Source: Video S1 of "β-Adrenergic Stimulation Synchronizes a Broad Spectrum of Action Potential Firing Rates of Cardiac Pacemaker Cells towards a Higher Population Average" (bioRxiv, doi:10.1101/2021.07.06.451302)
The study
The authors enzymatically isolate single sinoatrial node (SAN) cells from hearts of male Hartley guinea pigs and use calcium imaging to measure their spontaneous activity before and during β-adrenergic receptor stimulation with isoproterenol, comparing many cells.

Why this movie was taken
It is the basal (control) recording of one example cell, made before any isoproterenol; a separate movie shows the same cell during stimulation. The cell is loaded with the calcium indicator Fluo-4 (shown in greyscale, brighter when calcium rises) and filmed in 2D with a CCD camera on an inverted fluorescence microscope, 63x oil lens, at 35 °C. Single panel; 100 frames per second, 3.67 s in total, so 10 ms per frame. There is no printed clock or scale bar. The SAN cells studied are described as spindle-shaped; the paper does not identify the other bright round objects in the field.

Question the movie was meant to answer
Without stimulation, does the calcium signal in this cell change over time, and if so where in the cell, and with what timing?

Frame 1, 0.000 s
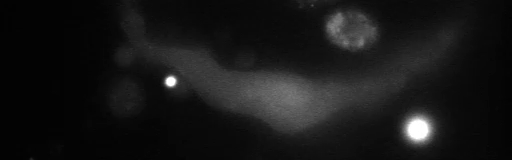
A single pacemaker cell from the guinea pig sinoatrial node lies here as a long, bent spindle, its thick middle tapering into two thin arms. From other work, such cells beat without any nerve input: membrane currents, including the funny current, slowly depolarize the cell between beats, while the sarcoplasmic reticulum releases small local puffs of calcium through ryanodine receptors. The sodium-calcium exchanger exports this calcium and carries inward current, helping bring the membrane to threshold. L-type channels then open, and the calcium entering triggers release throughout the cell; SERCA and the exchanger clear it before the next cycle. Fluo-4 reports free cytosolic calcium, so this recording asks whether the cell makes local releases, whole-cell transients, both or neither before isoproterenol is added.

At this moment the cytosol carries a dim, smooth signal with no discrete bright spots or wave front, so no local release is evident. The cell is probably at or near resting calcium, though one frame cannot fix the phase of a cycle. The brighter middle probably reflects greater thickness, and perhaps the nucleus, rather than higher calcium. The intensely bright spheres and the granular round body nearby are separate from the cell and unidentified, possibly debris or damaged cells that hold dye.

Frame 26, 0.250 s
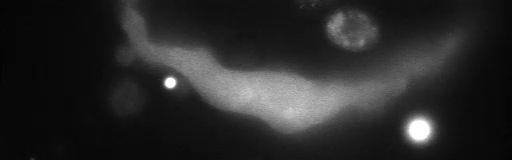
The pacemaker cell fired a whole-cell calcium transient with no added stimulus, after a series of local releases. Average Fluo-4 stayed at its diastolic level until about 0.12 s, but small patches were already lighting up: at the base of the far arm at 0.05 to 0.07 s, on the bulging margin at 0.07 to 0.12 s, in the arm beside the small sphere at 0.08 to 0.11 s, and in the far arm from 0.13 s, spreading toward the middle by 0.16 s. Each rose up to about 25 to 45% above rest. These are probably ryanodine receptor clusters opening in late diastole; guinea pig pacemaker cells are known to do this, mostly near the surface, and the exchanger is thought to turn that calcium into inward current (PMC5612473). By 0.18 s the middle and both arms rose together, half-rise agreeing within about 5 ms, which suggests an action potential opening L-type channels throughout the cell.

Near the peak at 0.20 s a central oval was dimmer than its surroundings, probably the nucleus. Interior patches on either side of it peaked later, at 0.21 to 0.22 s, while the arms already dimmed. By 0.25 s the cell is dimming overall, with faint remnants of those patches: clearance, probably by SERCA and the exchanger, is under way.

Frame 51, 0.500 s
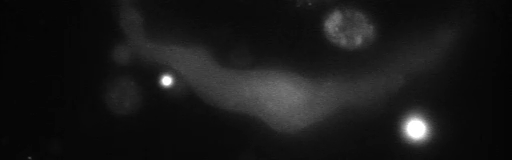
The pacemaker cell spends this interval clearing calcium, with no second transient, and it does so in two phases. Fluo-4 falls steeply at first, slows to a shoulder near 0.31 s, falls faster again from about 0.34 to 0.40 s, then tails off. Simple removal that weakens as free calcium drops would not speed up again. A likely guess is that calcium still enters through L-type channels during the action potential, and that when the membrane repolarizes this entry stops and the exchanger works harder. Voltage is not recorded, so this cannot be confirmed. The whole field also slides briefly around 0.35 to 0.50 s, so spatial detail is less secure here.

The presumed nucleus, dimmer than the cytoplasm near the peak, is from about 0.33 s the brightest part of the cell. It was also the brightest part at rest, so that alone shows no delay; thickness or dye behaviour may explain it. Its slower fall does: it takes about 0.12 s to lose half its rise, against about 0.06 s in the arms. Slow nuclear decay is known in rat ventricular cells, where calcium leaves mostly through nuclear pores (PMC6373492). By 0.50 s no local release is convincing.

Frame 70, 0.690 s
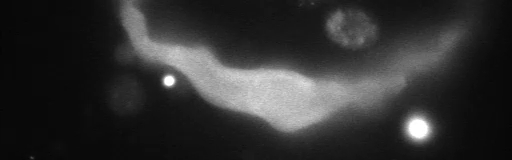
The pacemaker cell fires a second whole-cell calcium transient, again with no added stimulus and again after local releases. Average Fluo-4 reaches its low near 0.58 s. From 0.60 to 0.64 s a patch brightens beside the presumed nucleus toward the bulge and widens toward the far arm; from 0.62 s further patches appear in the arm beside the small sphere and on the concave margin, and by 0.64 to 0.65 s on the bulging margin. They start well before the upstroke and lie apart from one another, which fits ryanodine receptor clusters opening spontaneously in late diastole better than the start of one triggered rise. The latest ones could already involve L-type entry; without voltage they cannot be told apart.

From 0.66 s both margins lead, and the middle and both arms reach half their rise together near 0.67 s, peaking at about 0.69 s. Such speed favours an action potential recruiting ryanodine receptors cell-wide over a slow wave. At 0.69 s the margins slightly outshine the centre, consistent with calcium entering the nucleus later. The two half-rises, near 0.18 and 0.67 s, lie about 0.5 s apart, or two beats per second, though one interval cannot show how regular the rhythm is.

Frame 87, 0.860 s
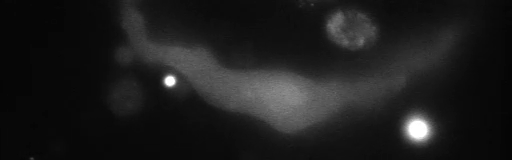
The pacemaker cell clears its second transient, but one region releases calcium late. From 0.70 s, when both arms are already dimming, a patch beside the presumed nucleus toward the small-sphere arm outshines everything around it, and it is brightest at 0.71 s. It then slides along the nuclear edge toward the bulge at 0.72 to 0.74 s, leaving a faint remnant by 0.75 s. On the first beat too, interior patches beside the nucleus peaked after the rest of the cell. This suggests ryanodine receptor clusters in the cell interior opening after the cell-wide release, each perhaps triggering the next along the nucleus. L-type channels sit in the surface membrane and pacemaker cells generally have few T-tubules, so deep stores may depend on calcium spreading inward. Late firing of a locally recovered or heavily loaded store is also possible.

Clearance slows to a shoulder at about 0.80 s and then quickens slightly again toward 0.86 s, repeating the two-phase fall of the first beat. From about 0.80 s the presumed nucleus is again the brightest region, as it is at rest. At 0.86 s Fluo-4 is still well above its diastolic level, with no further local release evident.

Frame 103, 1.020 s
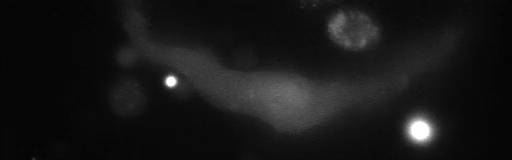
The pacemaker cell is in late diastole, still removing the last calcium from its second transient. Fluo-4 falls slowly and without interruption in the middle and both arms, with no new rise by 1.02 s. Removal this slow is expected at low free calcium, where SERCA and the exchanger work far below their maximum rates. In pacemaker cells generally, the membrane is now depolarizing slowly and ryanodine receptors are recovering; neither can be seen here.

The presumed nucleus remains the brightest region, but its contrast with the cytoplasm softens as it dims, consistent with calcium leaving it by diffusion. A faint speck beside it is clearest at 0.97 and 1.02 s, but it sits at nearly the same place from 0.86 s, so it is more likely dye held in an organelle than a release. No local release is convincing. If the roughly 0.5 s interval holds, the next transient should begin near 1.15 s.

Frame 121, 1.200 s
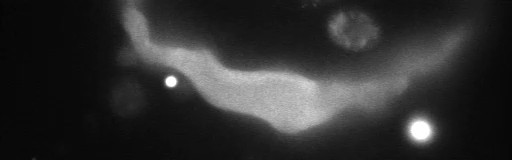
The pacemaker cell fires its third unstimulated whole-cell transient, close to the predicted time and after another set of local releases. Average Fluo-4 reaches its low near 1.10 s, but a spot near the bulging margin flickers at 1.09 s, and two patches along that margin brighten at 1.12 to 1.13 s. At 1.14 to 1.15 s a bright patch appears in the outer small-sphere arm and another in the far arm, and by 1.15 to 1.16 s more light up at the base of the far arm and beside the bulge. Most lie along the cell edge, where ryanodine receptors under the surface membrane could feed calcium to the exchanger. That could help depolarize the cell, though this movie records no current.

At 1.17 to 1.18 s a chain of patches lines both margins of the middle while the presumed nucleus barely changes; spontaneous release and early L-type entry probably overlap here. The middle and both arms then reach half their rise together near 1.19 s, too synchronous for a slow wave. Half-rises near 0.18, 0.67 and 1.19 s give two intervals of about 0.5 s, supporting a fairly regular rhythm near two beats per second. At 1.20 s the edges outshine the centre, consistent with calcium reaching the nucleus later.

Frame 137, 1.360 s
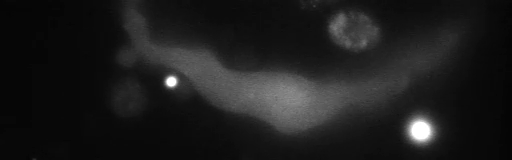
The pacemaker cell clears its third transient, but again part of its middle releases calcium late. From 1.21 s, as both arms begin to dim, a patch brightens between the presumed nucleus and the bulging margin, on the far-arm side. It then moves along the nuclear edge toward the small-sphere arm, passing beneath the nucleus by 1.24 to 1.26 s and merging into the falling signal by 1.28 s. A weaker patch lights on the small-sphere side as well. This could be a short calcium wavelet, each ryanodine receptor cluster triggering the next until it meets depleted or refractory stores, or separate clusters firing in turn. The second beat's late signal moved the opposite way along the same edge, so the route is not fixed. Late release beside the nucleus on three successive beats makes a chance event less likely and fits delayed recruitment of interior stores.

Clearance slows to a shoulder near 1.32 s and is slightly faster again by 1.36 s, as on earlier beats. The presumed nucleus is again brightest from about 1.31 s; it also loses its calcium more slowly than the arms, about 0.10 s to fall by half against 0.05 to 0.07 s.

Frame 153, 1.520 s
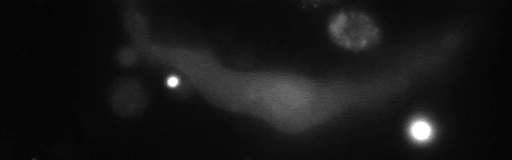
The pacemaker cell is in the slow tail of clearing its third transient and has not begun a fourth. Fluo-4 falls gradually in the middle and both arms, with less change from step to step toward 1.52 s. About 0.35 s after its onset, this beat is at much the same stage as the second beat was at 1.02 s, with a similarly dim cytoplasm, so removal seems to run a similar course from beat to beat. SERCA and the exchanger are probably both working, but the decay alone cannot separate their shares.

The presumed nucleus stays brightest while dimming with the rest, consistent with calcium still leaving through its pores. No patch brightens and lasts beyond the grain, so no local release is evident in this part of diastole; small or brief ones below the detection limit remain possible. At the roughly 0.5 s interval, calcium should turn upward again near 1.67 s.

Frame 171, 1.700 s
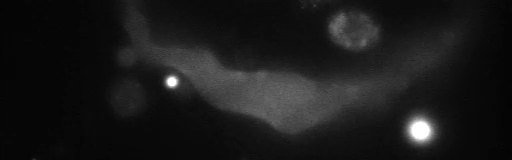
The pacemaker cell is starting its fourth unstimulated transient, close to the time its rhythm predicted, and local releases again come first. A small spot at the base of the far arm lights briefly at 1.55 s. Average Fluo-4 is lowest near 1.61 s and has barely changed at 1.67 s, yet from 1.64 s a patch brightens in the outer small-sphere arm, from 1.65 to 1.67 s a streak beside the presumed nucleus shifts toward the far arm, and at 1.67 to 1.69 s a streak along the bulging margin rises to more than half above rest. More patches join on the concave margin and in the far arm by 1.69 s. So the number and size of open release sites grow through late diastole, as expected if ryanodine receptors recover and then recruit neighbours.

At 1.70 s the cell is caught partway up the rise, with both margins of the middle leading and the presumed nucleus lagging. Receptors beneath the surface membrane probably open first. The earliest patches look spontaneous, while L-type current may drive the latest; voltage would be needed to separate them. Four early rises now give three intervals of about 0.5 s, further support for a steady pacemaker near two beats per second.

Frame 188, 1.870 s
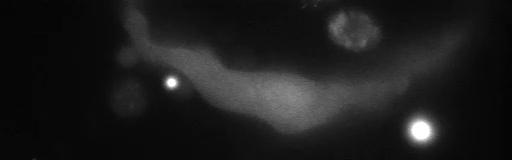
The pacemaker cell completes its fourth transient and is already clearing it. By 1.73 s Fluo-4 is bright in the middle and both arms; all regions reached half their rise near 1.71 s, within about 6 ms of each other, as expected if an action potential recruits release cell-wide. At that time calcium is high in a crescent between the presumed nucleus and the concave margin, where ryanodine receptors may be dense; the nucleus itself is dimmer.

From 1.74 s, while both arms and that crescent dim, a patch beside the nucleus toward the small-sphere arm brightens further, peaking at 1.75 s at about three times its resting level. It fades by 1.78 s to a remnant reaching toward the bulging margin. All four beats so far have shown late release beside the nucleus, which favours a local property, such as interior stores far from L-type channels, over chance. Clearance slows to a shoulder near 1.84 s and then quickens slightly. The presumed nucleus is brightest again from about 1.81 s, having lost its calcium more slowly than the arms.

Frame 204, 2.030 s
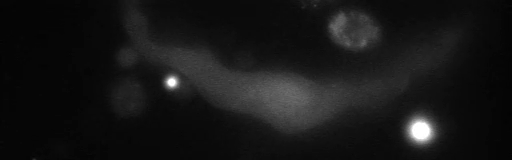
The pacemaker cell passes through the slow tail of its fourth transient, with no fifth yet. Fluo-4 dims steadily in the middle and both arms, with smaller steps toward 2.03 s, as expected when SERCA and the exchanger have less free calcium to work on. About 0.34 s after onset, the cell is at much the same stage as at 1.02 and 1.52 s, so clearance again follows a similar course.

The presumed nucleus stays brightest while fading, consistent with slow loss of calcium through its pores. A faint fleck between it and the bulging margin at 2.00 s has no clear counterpart at 2.03 s and barely exceeds the grain, so it is not a convincing release. If ryanodine receptors are opening locally now, their calcium is below what this recording resolves. At the established interval, calcium should turn upward near 2.2 s.

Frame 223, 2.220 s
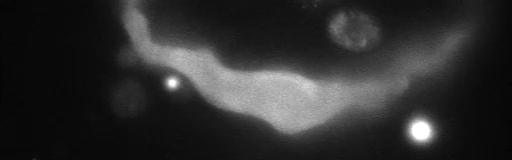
The pacemaker cell fires its fifth unstimulated transient, again when its rhythm predicted and again led by local releases. Average Fluo-4 is lowest near 2.12 s. A patch then lights in the far arm from 2.13 s and stays bright until about 2.18 s. A second appears beside the presumed nucleus toward the bulge from 2.14 s and spreads to the bulging margin by 2.17 to 2.18 s, and a third sits on the concave margin toward the small-sphere arm from 2.16 s. Each rises about 30 to 40% above rest and lasts several tens of milliseconds, so these are real local calcium signals, probably ryanodine receptor clusters opening and recruiting neighbours. They begin about 75 ms before the upstroke, roughly 85% of the way through the cycle; late-diastolic releases at a similar phase are known in guinea pig pacemaker cells (PMC5612473).

The middle and both arms then reach half their rise together near 2.21 s, which again favours recruitment by an action potential. At 2.22 s calcium is highest in a strip along the concave margin, where the fourth beat was also bright. The far arm looks dimmer because it is thin and blurred; its relative rise is as early as elsewhere. Five onsets give four intervals of about 0.5 s.

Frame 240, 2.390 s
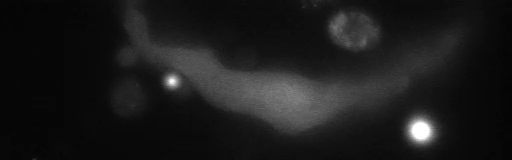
The pacemaker cell clears its fifth transient, with late release again in its middle. At 2.24 to 2.25 s, while both arms and the bright strip along the concave margin dim, a small patch between the presumed nucleus and the bulging margin stays close to its peak level and stands out from its surroundings. A second, weaker patch shows at 2.26 to 2.27 s toward the small-sphere arm. At 2.30 to 2.32 s a third site, between the nucleus and the bulge on the far-arm side, actually brightens against the falling background, and it remains slightly raised until about 2.35 s. That is long enough to be a local release, about 0.1 s after the upstroke. All five beats have now shown late release around the nucleus, but the exact spots and times differ. Interior stores there probably fire after the surface ones, with chance or local recovery deciding which ryanodine receptor clusters open.

Clearance slows to a shoulder near 2.32 s and quickens slightly afterwards, the same two-phase fall as before. By 2.36 s the presumed nucleus is clearly brightest, having lost its calcium more slowly than the arms.

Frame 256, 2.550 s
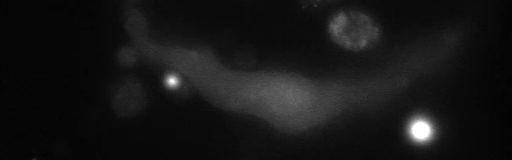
The pacemaker cell spends this interval in the slow tail of its fifth transient and has not begun a sixth. Fluo-4 falls in the middle and both arms together, with smaller steps toward 2.55 s, as SERCA and the exchanger work on less free calcium. About 0.36 s after onset, the cell is about as dim as at the same stage of earlier beats, so there is no sign that calcium is accumulating from beat to beat. That suggests entry and export roughly balance over each cycle, although store content is not measured.

The presumed nucleus stays brightest, and its contrast softens as it dims, consistent with slow diffusion out through its pores. A faint patch at the concave edge of the small-sphere arm at 2.55 s barely exceeds the grain, so no local release is convincing yet. At the established interval, calcium should turn upward near 2.7 s.

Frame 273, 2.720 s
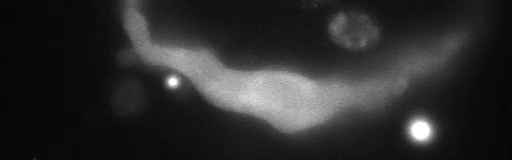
The pacemaker cell fires its sixth unstimulated transient, again close to the predicted time and after local releases that travel. Average Fluo-4 is lowest near 2.59 s. A spot at the concave edge of the far arm's base lights at 2.61 to 2.62 s. Then a patch brightens at the bulge side of that base at 2.63 s and, between 2.65 and 2.67 s, its centre shifts outward along the far arm as it widens. This looks like a short wavelet, each ryanodine receptor cluster probably triggering the next, although separate clusters firing in turn could look the same. Smaller patches appear at the edge of the small-sphere arm from 2.64 s and on the bulging margin from 2.65 s, both places that lit up before earlier beats.

By 2.68 s both margins of the middle lead the rise, and all regions reach half of it near 2.69 s, consistent with an action potential and with release starting beneath the surface membrane. By 2.72 s both arms are past their peak, and calcium is highest beside the dimmer presumed nucleus, toward the small-sphere arm, where earlier beats also released late. Six onsets now give five intervals of about 0.5 s.

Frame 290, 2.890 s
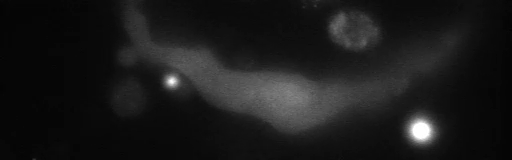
The pacemaker cell clears its sixth transient, with late release in its middle as on every beat so far. At 2.73 s, while both arms dim, the patch beside the presumed nucleus toward the small-sphere arm peaks at about three times its resting level. It then slides along the nuclear edge toward the bulge by 2.74 to 2.75 s. A second patch stands out on the same side of the nucleus, nearer the far arm, at 2.75 to 2.78 s, before both merge into the falling signal.

This direction repeats that of the second beat, whereas on the third beat the late signal started on the far-arm side and moved toward the small-sphere arm. A wavelet with one fixed route is therefore less likely than ryanodine receptor clusters around the nucleus firing in a variable order, sometimes in sequence, perhaps as calcium diffuses inward to stores that have not yet emptied.

Clearance slows to a shoulder near 2.83 s and then quickens slightly before easing again. From about 2.83 s the presumed nucleus is clearly brightest, having lost its calcium more slowly than the arms.

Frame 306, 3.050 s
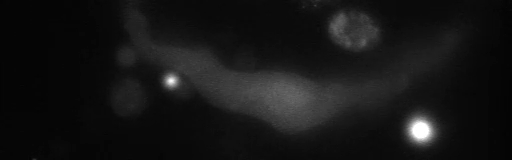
The pacemaker cell is in the slow tail of its sixth transient and has not begun a seventh. Fluo-4 dims in the middle and both arms together, with smaller steps by 3.05 s, as expected when SERCA and the exchanger have less free calcium to remove. The granular round body and the bright spheres hold nearly steady meanwhile, so bleaching or a change in illumination does not explain the fall. About 0.37 s after onset, the cytoplasm is about as dim as at this stage of earlier beats, so calcium still shows no build-up.

The presumed nucleus remains brightest while its edge softens, consistent with calcium leaving slowly through its pores. No patch rises and lasts above the grain, so ryanodine receptors are either mostly closed or releasing too little to be resolved here. At the established interval, calcium should turn upward near 3.2 s.

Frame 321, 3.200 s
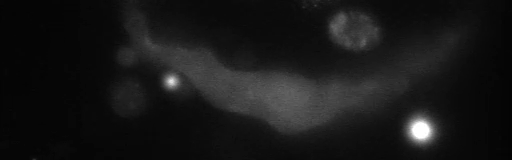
The pacemaker cell starts its seventh unstimulated transient, preceded, as before each earlier beat, by several local calcium releases. A small spot flashes at the concave edge of the small-sphere arm at 3.08 s. Average Fluo-4 is lowest near 3.12 s, when a broad patch starts to brighten in that arm; it lasts until about 3.16 s. From 3.14 s a second patch lights at the base of the far arm, a site that also fired before several earlier beats, and from 3.16 to 3.18 s a third appears nearer the bulging margin, with more of the far arm joining by 3.19 s. The near-simultaneous start at distant sites suggests that clusters of ryanodine receptors recover at similar times after each beat rather than one site driving all the others. Exported through the exchanger, such calcium would help depolarize the membrane, but this movie cannot show that it triggers the beat.

By 3.20 s calcium is rising modestly in the middle and both arms, most at scattered patches, and the presumed nucleus stands out less. Seven onsets now give six intervals of about 0.5 s.

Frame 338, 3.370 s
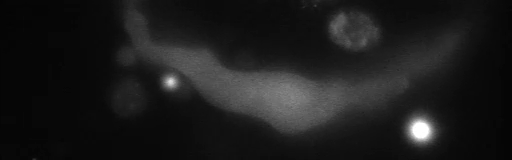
The pacemaker cell completes and clears its seventh transient, with late release on both sides of the presumed nucleus. All regions reach half their rise near 3.22 s, again fast enough to suggest an action potential, and at 3.23 s calcium is high along the concave margin, as on the fourth and fifth beats. At 3.25 to 3.26 s, while that margin and the arms dim, a patch beside the nucleus toward the small-sphere arm brightens beyond its own 3.23 s level, then fades by 3.28 s.

At 3.29 s a second patch brightens against the falling signal on the far-arm side, between the nucleus and the bulge, and is gone by about 3.32 s. The same site released late on the fifth and sixth beats. This could be a wavelet running round the nucleus or neighbouring ryanodine receptor clusters firing in turn. Late release has now followed all seven beats at varying spots, which fits interior stores emptying after the surface ones.

Clearance slows to a shoulder near 3.34 s and is slightly faster again by 3.37 s. From 3.34 s the presumed nucleus is brightest, having lost its calcium more slowly than the arms.

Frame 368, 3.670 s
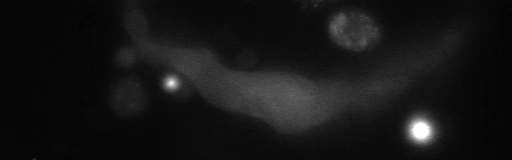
The pacemaker cell finishes clearing its seventh transient and, as the recording ends, makes the local releases that have come before every earlier beat. Fluo-4 falls in the middle and both arms to a low near 3.60 s, probably as SERCA and the exchanger run short of free calcium. At 3.61 to 3.63 s a clear patch lights in the far arm near the middle, and at 3.62 to 3.65 s another follows beside the presumed nucleus toward the bulge. More appear in the small-sphere arm and on the concave margin at 3.64 to 3.67 s, and in the outer far arm at 3.66 to 3.67 s. Ryanodine receptor clusters are probably opening as their stores recover. Average Fluo-4 has risen about 5% by 3.67 s; an eighth transient is due near 3.7 s but is not seen.

Without stimulation, then, this cell made seven whole-cell transients about 0.5 s apart. Each was preceded by scattered local releases in late diastole and followed by variable late release around the nucleus. Whether the local releases help set the rate remains untested here.

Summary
This isolated pacemaker cell fired seven whole-cell calcium transients without stimulation, reaching half-rise near 0.18, 0.67, 1.19, 1.71, 2.21, 2.69 and 3.22 s. Before every one, local patches of calcium brightened at scattered sites, mostly along the margins and in both arms, starting about 70 to 130 ms ahead. Each transient then rose within about 30 ms, with the middle and both arms reaching half-rise within about 7 ms of each other. The margins peaked first, and interior patches beside the presumed nucleus peaked 10 to 30 ms later, in varying places on all seven beats. The fall had two phases, slowing to a shoulder about 0.11 s after the peak and then quickening again. There was no build-up between beats.

Probably, local releases feed the sodium-calcium exchanger, an action potential opens L-type channels, ryanodine receptors release calcium under the surface, and that calcium recruits deeper stores. SERCA and the exchanger then clear it. From other work, guinea pig pacemaker cells make such diastolic releases, and the exchanger current they carry speeds the next depolarization (PMC5612473). Voltage, currents and store content were not recorded.

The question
The movie answers clearly. Without stimulation, Fluo-4 rises and falls rhythmically throughout the cell, at intervals of 0.49 to 0.52 s (mean 0.51 s, about 2 Hz). Dim diastolic frames (0.000, 3.670 s) contrast with the near-peak frame at 2.720 s; 1.020 and 1.870 s show decay. The neighbouring bodies show only faint stray light from the cell.

Between beats the signal is not silent: late diastole carries roughly seven to eleven candidate local signals per cycle, a few of which could be noise. Recurring sites include the base of the far arm, the outer far arm, the bulging margin, the concave margin and the small-sphere arm. Clear examples are at 0.14 to 0.16 s, 2.13 to 2.18 s, 2.63 to 2.67 s and 3.61 to 3.65 s. The movie cannot show that they set the rate.

The nucleus is brightest at rest as well as during decay, so brightness alone does not show a lag. Its slower fall does: about 0.10 s to lose half its rise, against about 0.06 s in the arms.

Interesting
First, local releases precede every beat, and some spread, for example outward along the far arm before beat 6. I am confident that they occur and less sure that they drive the beat. Simultaneous voltage recording, with exchanger block or low-dose ryanodine, could test whether they hasten depolarization.

Second, release spreads inward after each upstroke, around the nucleus and in no fixed direction: the late signal moved toward the bulge on beats 2 and 6 but started on the far-arm side on beat 3. Along the kymograph line beats 3 and 5 look dim, but beat 3 was strongest on the other side of the nucleus. Varying location is therefore at least part of the explanation, and true alternans is less likely. Sparse T-tubules would explain the delay; membrane staining with fast confocal imaging would test it.

Third, the shoulder and later quickening of the fall recur on all seven beats and in both arms. My guess is that the shoulder reflects continued L-type entry and the quickening marks repolarization, with confidence low to moderate. Voltage and calcium recorded together would decide.

